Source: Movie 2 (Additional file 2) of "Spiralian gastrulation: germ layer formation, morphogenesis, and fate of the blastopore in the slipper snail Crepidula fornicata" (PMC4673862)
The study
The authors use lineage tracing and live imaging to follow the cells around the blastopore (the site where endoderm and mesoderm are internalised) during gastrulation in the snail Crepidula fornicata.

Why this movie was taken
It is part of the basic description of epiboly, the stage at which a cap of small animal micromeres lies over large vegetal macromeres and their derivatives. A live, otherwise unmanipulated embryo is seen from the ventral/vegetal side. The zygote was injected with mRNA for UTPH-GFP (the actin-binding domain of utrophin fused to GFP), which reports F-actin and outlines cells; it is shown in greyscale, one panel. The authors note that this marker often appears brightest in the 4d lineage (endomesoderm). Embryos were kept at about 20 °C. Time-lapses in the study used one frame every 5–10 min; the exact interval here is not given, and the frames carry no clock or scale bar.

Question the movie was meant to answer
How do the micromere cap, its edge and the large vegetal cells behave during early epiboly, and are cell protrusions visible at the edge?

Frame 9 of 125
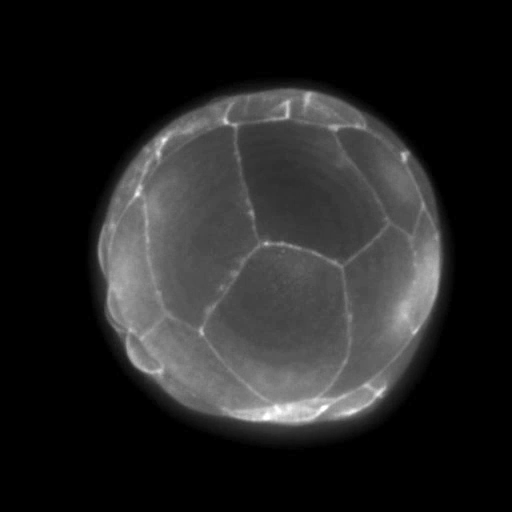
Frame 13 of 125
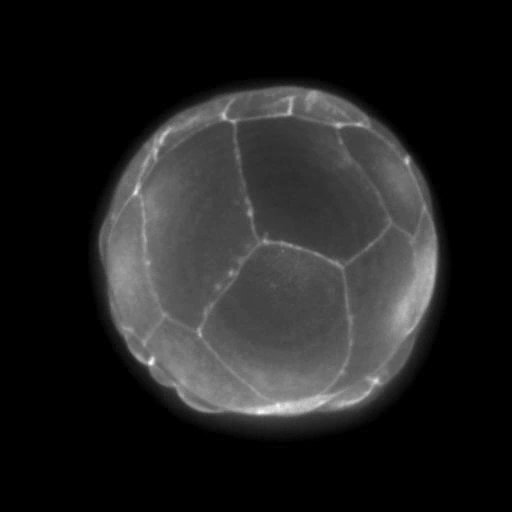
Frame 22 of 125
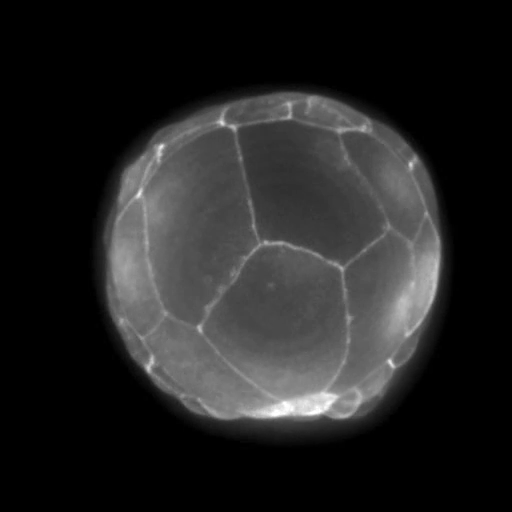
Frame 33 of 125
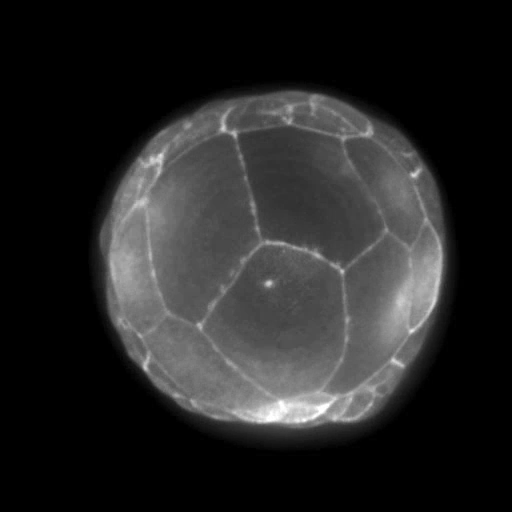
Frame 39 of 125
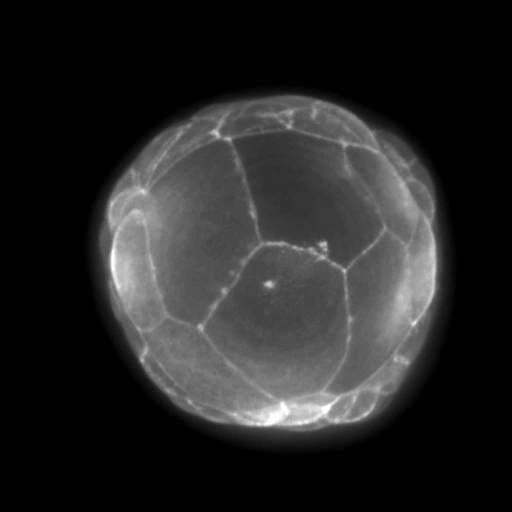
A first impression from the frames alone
Rounding and probable divisions occur in near-paired left-right positions and progress from the 4d-like side toward the opposite rim. The notes treat the divisions as simply staggered, but the whole movie suggests spatial order. Domes rise on both sides of the actin-rich group around frames 8-25. They then rise on both opposite flanks at nearly the same time, around frames 36-43. At the rim opposite the group they rise only around frames 89-103, with a further rounding at 109-117. If real, this is a bilateral mitotic schedule with a posterior-to-anterior trend, in a cap whose earlier cleavages were spiral. A rim that divides region by region could also explain why it advances unevenly. Inference: exceptions exist, such as the second rounding beside the group at 75-93, and hidden deeper divisions could change the pattern.

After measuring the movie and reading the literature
Snail embryo edge cells divide near-together left-right
In one slipper-snail embryo, ten edge cells rounded up or divided region by region, with the two sides of each region roughly 20 to 85 minutes apart and the region opposite the mesoderm-forming cells last, but other cap cells did not follow this order.

Epiboly in the slipper snail spreads a cap of small cells over large yolky ones. The first reader proposed that cap cells at the rim divide in left-right pairs, sweeping away from the 4d-like group. I unwrapped the rim and scored each rounding, furrow and new wall.

First, what is missing: Movie 2 has no nuclear or lineage label, scoring was by eye, and it is one embryo. True cell partners, reproducible order and cause cannot be tested on these files.

A regional pattern is there. Ten boundary-touching events were scored, nine with a visible split: posterior cells at frames 10-26, flank cells at 42-52, and far-pole cells rounding at 93-101 and 107-117. At about 5 min per frame (Fig 2f) the sides differ by 20-45 min in four of five pairs and about 85 min in the fifth. Distance from the 4d axis tracks timing (rho 0.91). Left and right match better than shuffled (p = 0.033, four of 120 permutations), but the tied permutations swap partners within a region, so the match is regional, not cell by cell.

The sweep is not general. Across all 21 scored events the trend is weak (rho 0.32, p = 0.16); 11 submarginal events give rho -0.26; automated domes give 0.08, though that method misses one obvious dome. Anterior-half cells behind the rim are active at 17-25 and posterior cells again at 72-98. At frame 1 the far pole already has bright walls and a fading bump, so it may have divided just before filming, and the order may depend on where the movie starts.

Other embryos support pairing, not order. In Movie 6 three pairs enter anaphase 3-7 frames apart, with the anterior pair before the more lateral one, opposite to the proposal; some right-edge mitoses look unpaired. Movie 3 has one clear pair, frames 58 and 69. Movie 1 is loose.

The simplest account, inferred, is a lineage timetable with small left-right offsets. The presumed 4b cell lies off the midline, so some partners may not correspond.

The paper says divisions occur continuously throughout the epithelium, and Fig 9 marks paired 3a2/3b2 divisions without lags. In Ilyanassa, mitotic timing becomes bilateral and polarised along the 4d axis, with 2b derivatives 15-40 min late. What remains new is small: a live, later, single-embryo Crepidula example. Traced clones and nuclei, filmed from before 75 hpf, would decide it.

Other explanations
1. True posterior-to-anterior mitotic wave across the cap (~7%). For: marginal rho 0.91 in 10 events. Against: no trend in 21 events, 11 submarginal events or automated domes; anterior-half submarginal cells at 17-25 and posterior second round at 72-98; Movie 6 goes anterior first in its two lowest pairs.
2. Chance or non-homologous matching in a busy rim (~20%). For: small n, unblinded, within-region partner swaps tie exactly (p = 0.033 = 4/120), 4b off-axis, unpaired mitoses in Movies 1 and 6. Against: three anaphase pairs in Movie 6 and one pair in Movie 3.
3. Window effect: every region cycles and the start of filming sets the apparent order (~50%; compatible with the best explanation). For: bright recent-looking walls at the far pole in frame 1, posterior re-rounding before the far pole divides. Against: the earlier division is not on film.
4. Blebs, death or drift, not division (<5%). Against: persistent new walls or two-lobed profiles in 9 of 10. For: the 344 deg event.
5. Contact with 4d or tension triggers nearby divisions (~5%). Untested; no manipulation here.

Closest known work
Nearest, opened by passages: PMC2676505 (Ilyanassa, a related caenogastropod, to 84 cells). Spiral cleavage gives way to bilaterally symmetric mitotic timing polarised along the axis through 4d; 2b derivatives lag other quadrants by 15-40 min; some right-hand cells (3c11, 4dR12) divide early. Same: left-right matching, quadrant opposite 4d late, modest side lags. Differs: earlier stage, identified nuclei, mitotic quiescence at onset of epiboly. Left as new: only that a similar regional timing is visible live at the Crepidula rim at ~75-85 hpf, in one embryo.
PMC4673862 (source, opened): Fig 9 paired 3a2/3b2 divisions, later stage, lags not given.
PMC3724503 (not opened; abstract opening): Crepidula 4d sublineage cleavages are bilateral.
PMC6805352 (not opened): annelid brain, spiral to bilateral.
PMC5603038 (not opened): Crepidula first-quartet fates.
Conklin's Crepidula monograph, cited by both opened papers, was not read and may already describe this.

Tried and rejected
Automated outline kymograph recovers obvious domes (126 deg frame 15, 206 deg frame 17, 289 deg frame 41, 27 deg frame 101) but misses the obvious 237 deg dome, which lies inside the silhouette; its null trend (rho 0.08) is weak evidence alone. Full-circumference panel too small to use. Permutation test cannot separate homologous from neighbouring partners within a region. Mirror-axis scan best at 0 deg for marginal and 10 deg for all events, but uses the same hand-picked events. Movie 1: bright clones on both sides carry spindles from ~37, the right progressing sooner; other right and left mitoses fall tens of frames apart; faces posterior, so no test of order. Movie 6 right-edge mitoses ~48-56 appear unpaired. Movie 7 seen at 16 frames only. General wave rejected once submarginal and second-round events were included.

